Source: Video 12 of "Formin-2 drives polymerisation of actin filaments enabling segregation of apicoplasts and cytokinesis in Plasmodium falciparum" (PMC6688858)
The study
The authors express a fluorescent actin-binding nanobody (actin-chromobody fused to Emerald, CB-EME) in the parasites Plasmodium falciparum and Toxoplasma gondii to film filamentous actin in living parasites, and test what actin and actin regulators, including the formin Formin-2, do during growth inside host cells.

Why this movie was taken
It is a control for the Toxoplasma CB-EME movies. The parasites are the RH-GFP line, with a gfp gene randomly integrated in the genome; GFP replaces the actin probe and is not an actin reporter. No gene of interest is disrupted. Live intracellular tachyzoites were filmed 24 h after inoculation on glass-bottom dishes, at 37°C and 5% CO2, on a widefield microscope (100x oil objective) with deconvolution. Three separate recordings are side by side, labelled Movie 23A, Movie 24 and Movie 30; GFP is shown in greyscale. Capture was at 0.33 s per frame; the printed clock (mm:ss) runs from 00:00 to 01:38. Scale bars 5 µm.

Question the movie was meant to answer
How is the GFP signal distributed within intracellular parasites, and does that distribution change over time?

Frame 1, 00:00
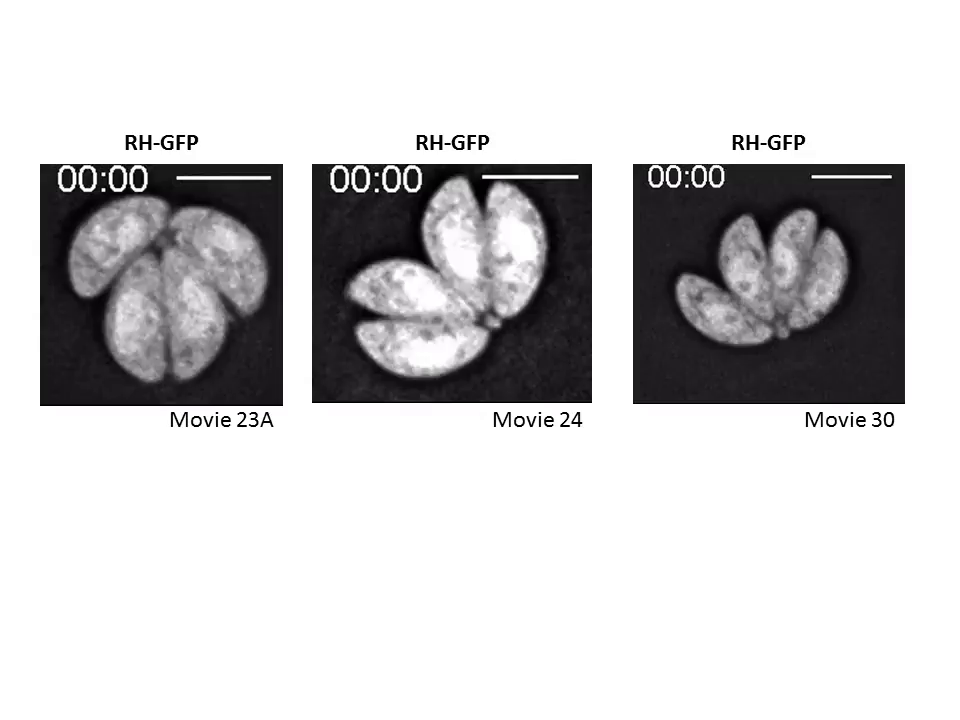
These are *Toxoplasma gondii* tachyzoites growing inside host cells. Each parasite normally lives in a parasitophorous vacuole and divides by endodyogeny, building two daughters inside a mother. Siblings stay joined at their basal ends around a residual body, forming a rosette with apical ends outward. In other work, F-actin runs through this junction and the vacuole, and siblings share cytosol there: a bleached wild-type parasite regains GFP from its neighbours within about 20-60 s (PMC5375643, PMC5477499). Actin also gathers near the nucleus (PMC6372287). This control asks what free GFP, which does not bind actin, does in the same setting: any pattern it shows should come from cell volume and organelle layout.

Each recording shows four parasites, consistent with two rounds of division from one founder. They fan out from a shared point, where small GFP-containing knobs, clearest in Movies 24 and 30, are probably the residual body. GFP fills each parasite to a smooth edge, with no filaments visible between siblings. The brighter central zone is probably the nucleus, which free GFP can enter. In Movie 30 each of these zones already holds one round dark spot, roughly 0.7 µm wide, as expected for a dense nucleolus that admits less GFP. Smaller dark spots outside the central zone are probably organelles that exclude GFP. In Movie 24 the central zones are partly saturated, hiding detail there. The host cell and the membranes are unlabelled, so although no daughter bud is evident, an early one could be missed.

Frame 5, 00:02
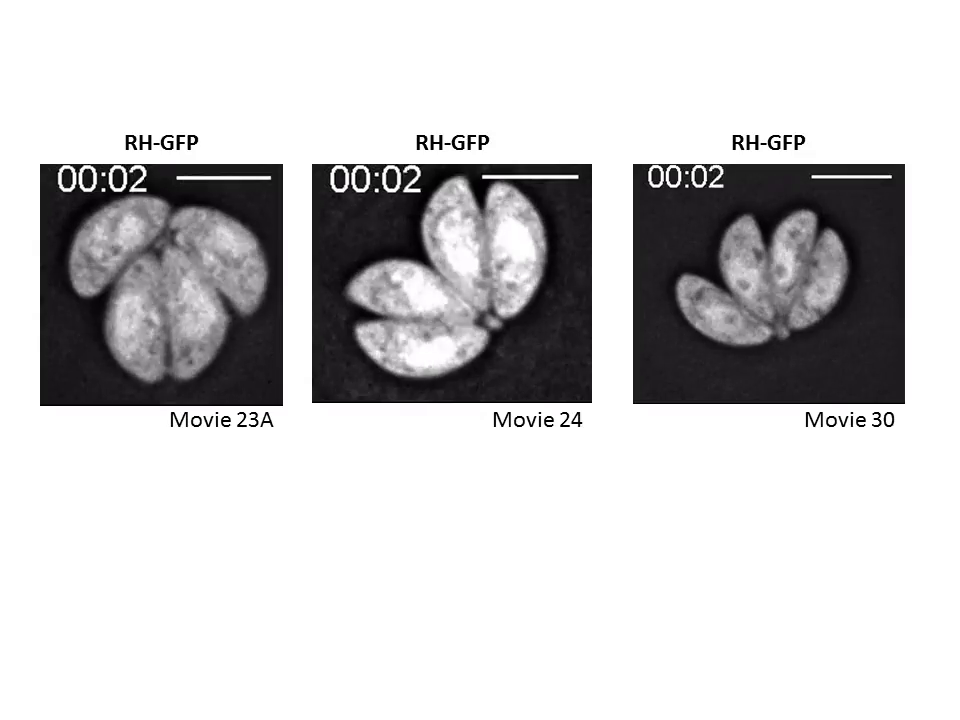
The parasites hold still over these two seconds: all twelve keep their shape and position, the siblings stay gathered at their shared basal point, and none glides, constricts or starts a visible bud. That is expected, because division takes hours and intracellular tachyzoites are mostly non-motile until egress.

GFP keeps the same overall distribution, filling each cell with a brighter central zone. In other cells, free GFP diffuses several micrometres in about a second, so this stable pattern probably reflects a steady state set by the accessible volume, including the nucleus, rather than GFP held on a structure. The round spots in the central zones of Movie 30 keep their places and contrast, which fits nucleoli. In Movie 23A's lower right parasite, two dark spots lie between the central zone and the apical end and are probably GFP-excluding organelles. Only the finer mottling flickers, through small organelles jostling, slight focus changes or deconvolved noise. No filaments or flow of GFP between siblings appear.

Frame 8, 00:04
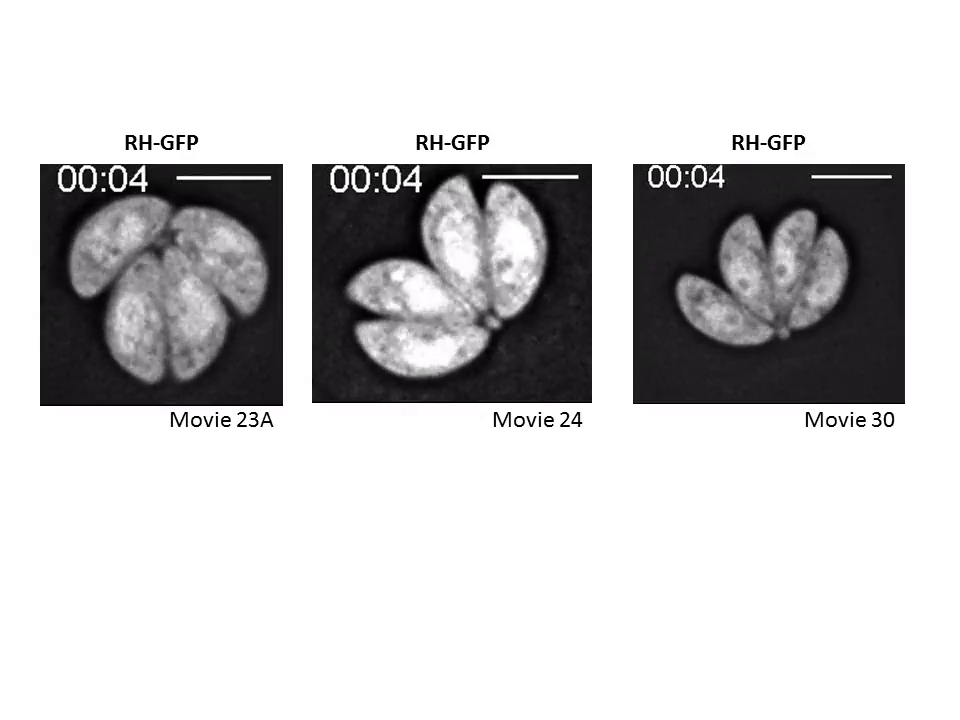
The parasites remain in the same steady state. Over these two seconds, all twelve tachyzoites keep their outlines and their attachment at the shared basal point, and GFP still fills each cell around its brighter central zone, with no filaments, waves or new accumulation.

The internal texture now separates into two kinds of dark spot. In Movie 30, one round spot stays at a fixed place inside each bright central zone, so these are probably nucleoli within GFP-filled nuclei. In Movie 23A's lower right parasite, the two spots toward the apical end lie outside the central zone and also persist, so they are probably GFP-excluding organelles of unknown identity. A small bright spot in one Movie 24 parasite, apical to the central zone, also persists. It could be a local pocket of thicker cytoplasm or a GFP aggregate, so free GFP is not perfectly uniform, and a single bright spot in the actin-probe movies would not by itself show F-actin. The finer mottling only flickers. The basal knobs in Movies 24 and 30 keep their GFP, but steady brightness cannot show whether siblings exchange cytoplasm there.

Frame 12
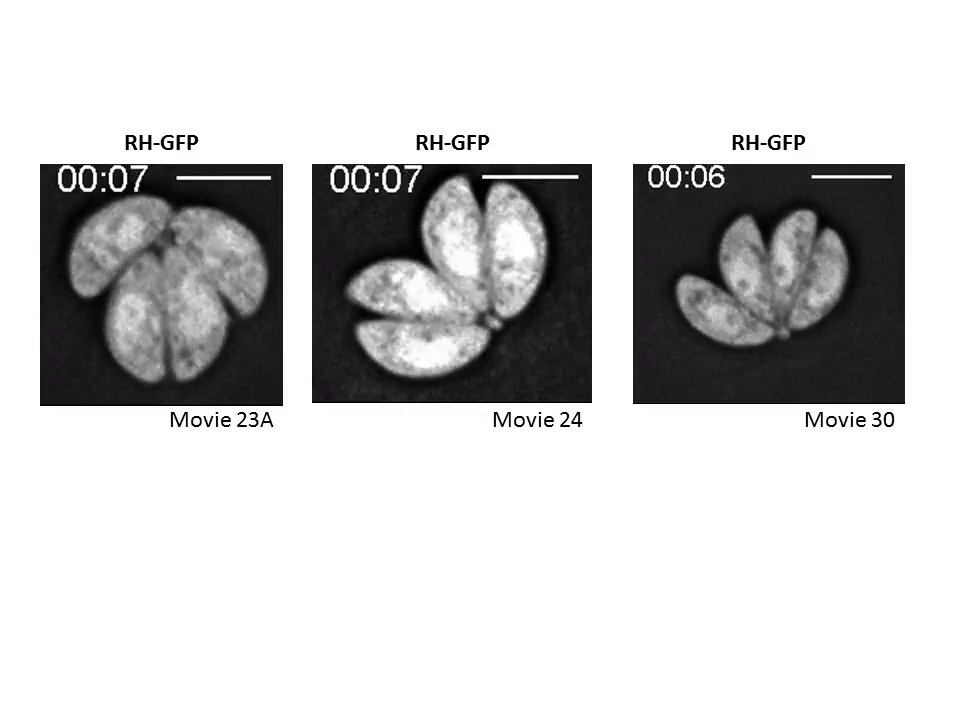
The parasites remain in the same steady state: over roughly two to three seconds, all twelve tachyzoites keep their shape and their position around the shared basal point. GFP still fills each cell around its brighter central zone. No filament, wave or lasting redistribution appears, as expected for a mostly freely diffusing protein.

The cytoplasmic texture keeps changing in fine detail. In Movie 23A, the dark patches across the right-hand upper parasite soften and rearrange without moving in a consistent direction, probably because small GFP-excluding organelles jostle or pass slightly through focus, though noise sharpened by deconvolution could look similar. The two apical dark spots in its lower right sibling stay put and gain contrast. The probable nucleoli in Movie 30 also hold their places.

The bright spot in Movie 24, just apical to the central zone, is still there. A feature that lasts several seconds is unlikely to be noise, but it is close to saturation, so it could be a small aggregate, a thicker pocket of cytoplasm, or a lobe of the nucleus lying partly out of the plane.

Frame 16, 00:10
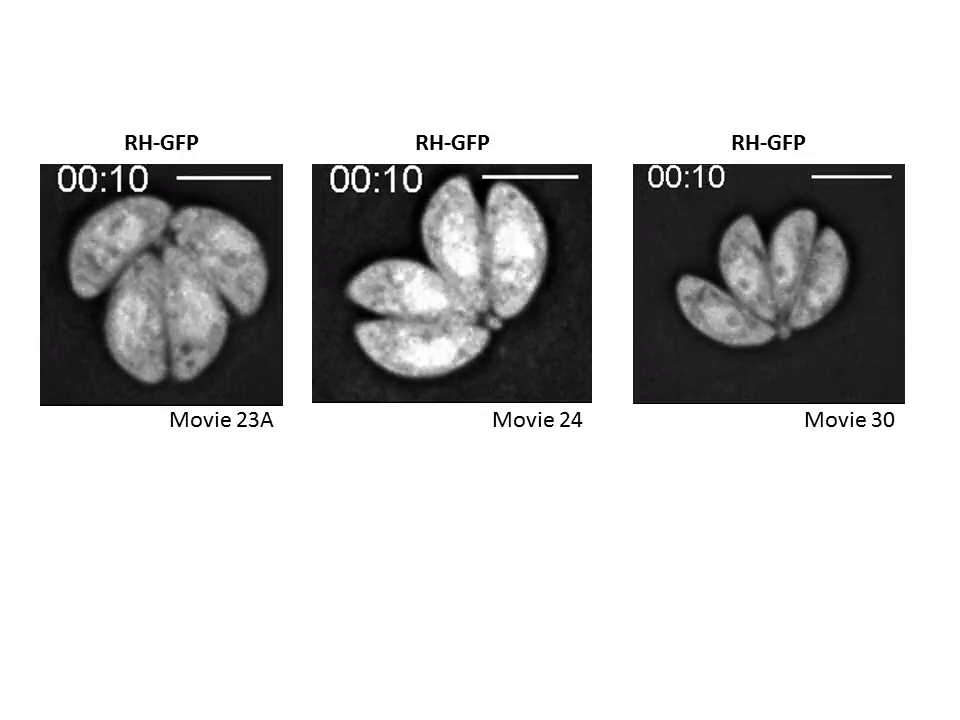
The siblings still hold their shapes and shared basal junction, and the organelle layout is at its clearest so far in Movie 23A. In the lower right parasite, the two dark spots between the bright central zone and the presumed apical end sharpen without changing place. The larger is roughly 0.7 µm wide and the smaller less, so they are probably GFP-excluding compartments such as a vacuole or the bulbs of rhoptries, though they are unlabelled. Both have been in these positions since 00:00, so they did not newly form or arrive; they became better focused. The central zones of the siblings also change texture, and the dark gap at the basal junction becomes clearer, so a slight focus shift or tilt of the whole group is likely.

Movie 24 has fewer saturated pixels than at the start, and neither it nor Movie 30 shows GFP collecting anywhere. Free GFP fills the remaining volume without filaments or directed flow, so changes in local contrast here need no actin-bound probe.

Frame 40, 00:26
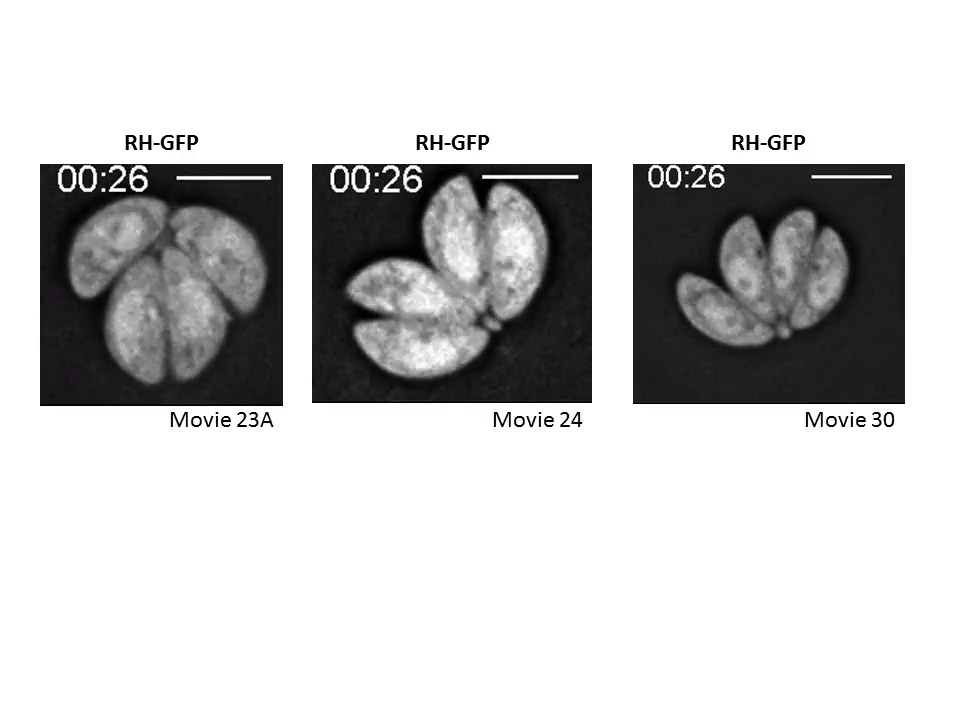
The siblings stay anchored at their basal junction over these 16 seconds, and GFP remains distributed through each parasite, with no filaments, buds or directed flow. What changes is which internal compartments stand out. In Movie 23A, the upper left parasite now shows a distinct oval zone with a darker rim and a dark spot inside, probably the nucleus with its nucleolus. In the lower right sibling, the smaller apical dark spot has nearly faded while the larger one stays in place with less contrast, and the basal gap has softened. Because several parasites change together while their outlines hold, a slow focus drift or tilt explains this better than organelle transport.

In Movie 30, one dark spot still sits at a fixed place in each of the four bright central zones. In other work, stains of the tachyzoite nucleus likewise leave the nucleolus unlabelled (PMC3068996), so nucleoli inside GFP-filled nuclei remain the best reading.

GFP dims in all three recordings by about a tenth without gathering elsewhere; photobleaching is likelier than protein loss over seconds. A tiny nub on the flank of Movie 23A's lower right parasite, beside the tip of the upper right one, is now clearer; its identity is unknown.

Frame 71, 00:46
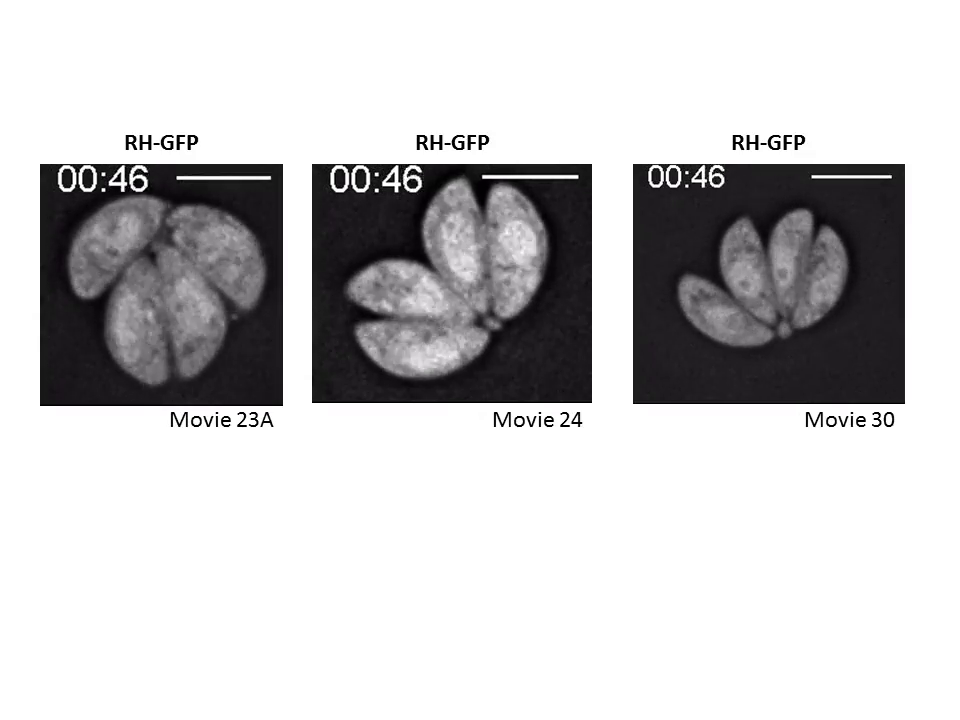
The parasites stay in the same resting state. Over these 20 seconds none buds or glides, and all twelve stay gathered at their shared basal points. GFP dims by about 12% in each of the three recordings while the area it fills stays constant, so photobleaching is more likely than leakage, degradation or shrinkage.

As saturation falls in Movie 24, the upper right parasite shows a sharply bounded bright oval, with mottled cytoplasm on its apical and basal sides. This supports GFP entering the nucleus, rather than brightness coming from cell thickness alone. The upper parasite of the left pair now shows dark spots apical to its central zone, probably GFP-excluding organelles. In Movie 30 the probable nucleolus of the leftmost parasite loses contrast while those of the two middle siblings remain, which fits a slight tilt of the group. In Movie 23A, the nuclear outline in the upper left parasite weakens while the basal gap between siblings darkens again.

By 00:44-00:46 the nub beside Movie 23A's lower right parasite looks like a separate dot, between that parasite's flank and the tip of its upper right sibling. It may be a small GFP-containing fragment or vesicle, or a protrusion whose thin connection is unresolved, so I cannot call it shedding. No filaments or directed GFP flow appear.

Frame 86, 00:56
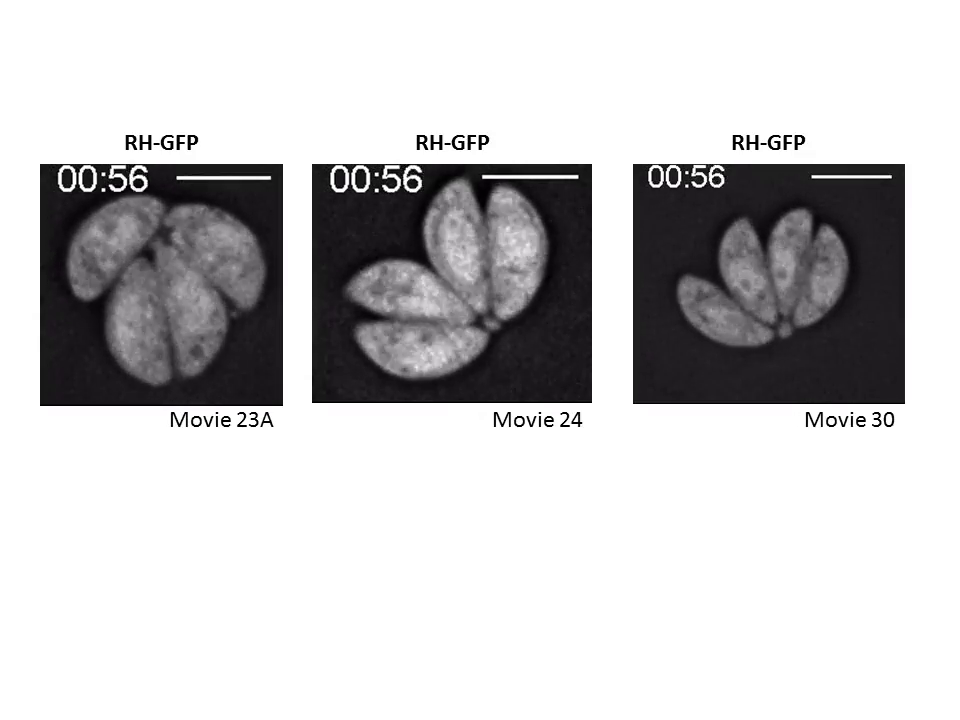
The lower pair in Movie 23A begins to shift at its basal junction, while the other parasites stay at rest. The dark gap beside the lower left parasite's basal tip grows and deepens, as that tip draws back by roughly 0.2 µm and its lower right sibling edges slightly toward the junction. This is slow slipping or tilting of two neighbours, not gliding; whether a thin basal link persists out of focus cannot be seen. GFP still fills each cell without filaments, flow or a new accumulation.

In the lower right parasite, the larger apical dark spot, still in almost the same place, sharpens again by 00:51 into a round spot roughly 0.6-0.8 µm wide and persists to 00:56. This is probably one GFP-excluding organelle seen at changing focus.

In Movie 24, the upper left parasite shows an oval bright zone with a darker rim, probably the nucleus bounded by its envelope and nearby ER, which would leave less room for cytosolic GFP. A thin dark line also crosses the basal end of the lower parasite, where a dark spot lay earlier; it may be a tubular organelle such as the mitochondrion, or folded membrane.

The dot in Movie 23A persists between the lower right parasite's flank and the upper right parasite's tip, so either parasite could own it.

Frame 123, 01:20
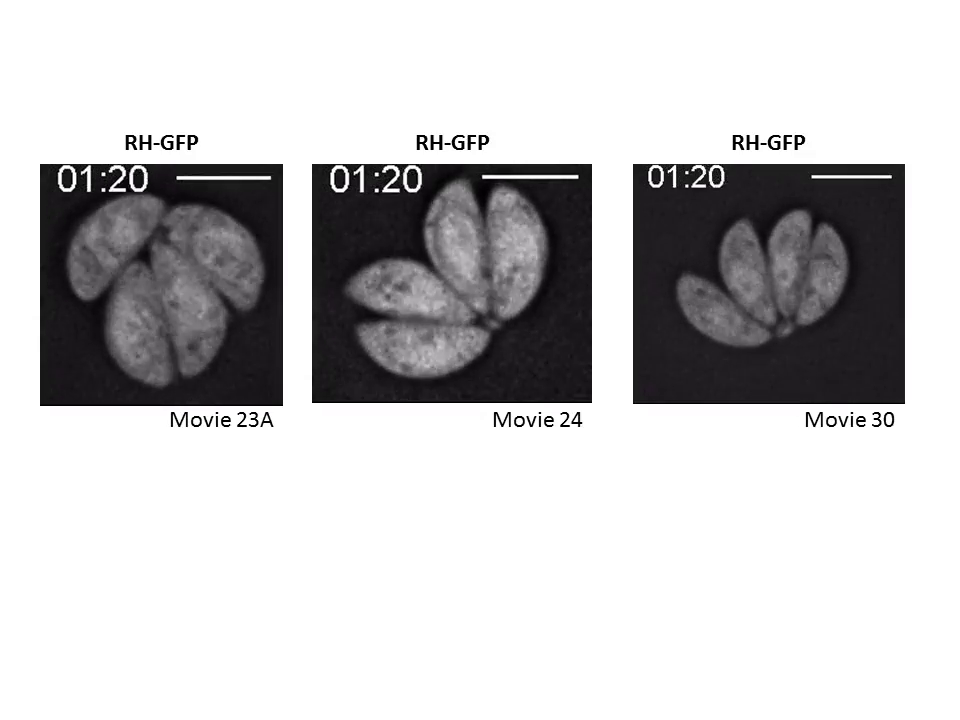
The lower pair in Movie 23A continues to slip apart at the junction. Over these 24 seconds the gap at the lower left parasite's basal tip widens further, to nearly twice its starting area, while that parasite sits slightly farther out and its lower right sibling slightly closer in. The total sliding is only about half a micrometre, so passive settling or tilt is more likely than motility. No parasite shows a bud, a filament or directed GFP flow, and GFP dims by about another 13% without pooling anywhere, which fits continued bleaching.

The residual-body knob in Movie 30 changes from nearly round to slightly elongated, so the junction is deforming or turning there too.

In Movie 24, the upper parasite of the left pair now shows two or three dark spots between its bright central zone and apical end. They hold nearly the same places from 01:08 to 01:20, so they are probably GFP-excluding organelles that are anchored or slow-moving rather than noise. Its upper left sibling keeps its dark-rimmed oval, strengthening the nuclear reading.

In Movie 23A, a similar oval appears in the upper right parasite, while the round dark spot in the lower right parasite stays in place with good contrast. The separate dot is gone, but a nub lies on that parasite's flank again at 00:59-01:17, so the earlier dot was probably a small protrusion or attached vesicle moving in and out of focus. By 01:20 it is faint.

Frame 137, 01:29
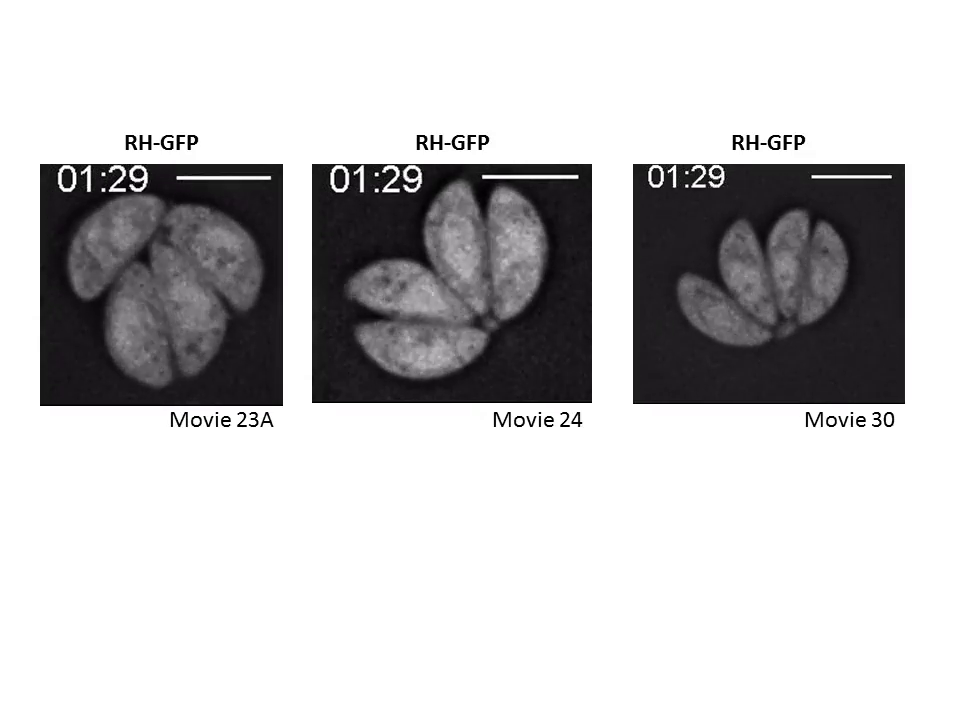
The siblings are at rest, with no buds, and GFP spread through each cell without filaments or directed flow. The gap that opened within Movie 23A's lower pair neither closes nor grows further, so the parasites have settled in a slightly new arrangement.

In Movie 23A, the lower right parasite keeps its round apical dark spot, with smaller ones nearby that show best by 01:28-01:29. The large spot has stayed within a few tenths of a micrometre, which favours one lasting, nearly fixed organelle. Its upper right sibling shows several small dark spots around its central zone, too many for one nucleolus, so some probably lie in cytoplasm above or below the nucleus.

In Movie 24, the dark spots in the upper parasite of the left pair hold their places, supporting slow-moving or anchored organelles. Its lower neighbour still has a thin dark line across its basal end, which makes the cytoplasm behind it look like a rounded compartment. GFP lies on both sides of the line, so this is probably an organelle or membrane sheet crossing the cytoplasm, not a bud or transfer to the residual body.

The knob in Movie 30 dims faster than the parasites do, probably as it leaves focus, though local change cannot be excluded.

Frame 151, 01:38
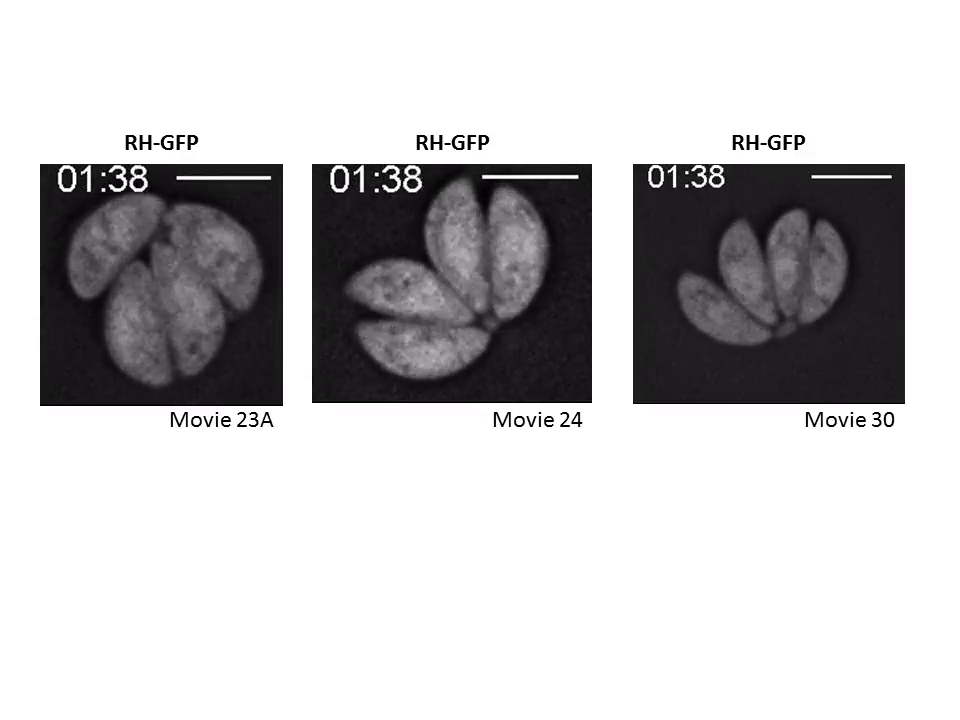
The parasites end the recording at rest, with GFP filling each cell and no filament, bud or directed flow. They are not arranged quite as they began: in Movie 23A the basal tips of the lower pair remain separated by the gap that opened earlier, and in Movie 30 the residual-body knob is now elongated, about 1.4 by 0.7 µm, and faint. Over 98 seconds GFP falls by about 45% in Movies 23A and 30 and similarly in Movie 24, while the area it fills stays constant, as expected of bleaching under continuous illumination.

The organelle layout varies only slightly. In Movie 23A, the lower right parasite keeps its distinct apical dark spot to 01:38, while its upper right sibling shows a ring-like central zone around 01:34-01:35 that then breaks into patches, fitting small focus shifts or local organelle movement. In Movie 24, the dark spots in the upper parasite of the left pair hold their places and contrast to the end, and the dark line across its lower neighbour's basal end persists without moving or cutting off the cytoplasm behind it.

Free GFP therefore reports accessible volume, including probably the nucleus. Filaments or directed flow seen with the actin probe would not be explained by diffusing GFP alone, although patchiness and flickering could be.

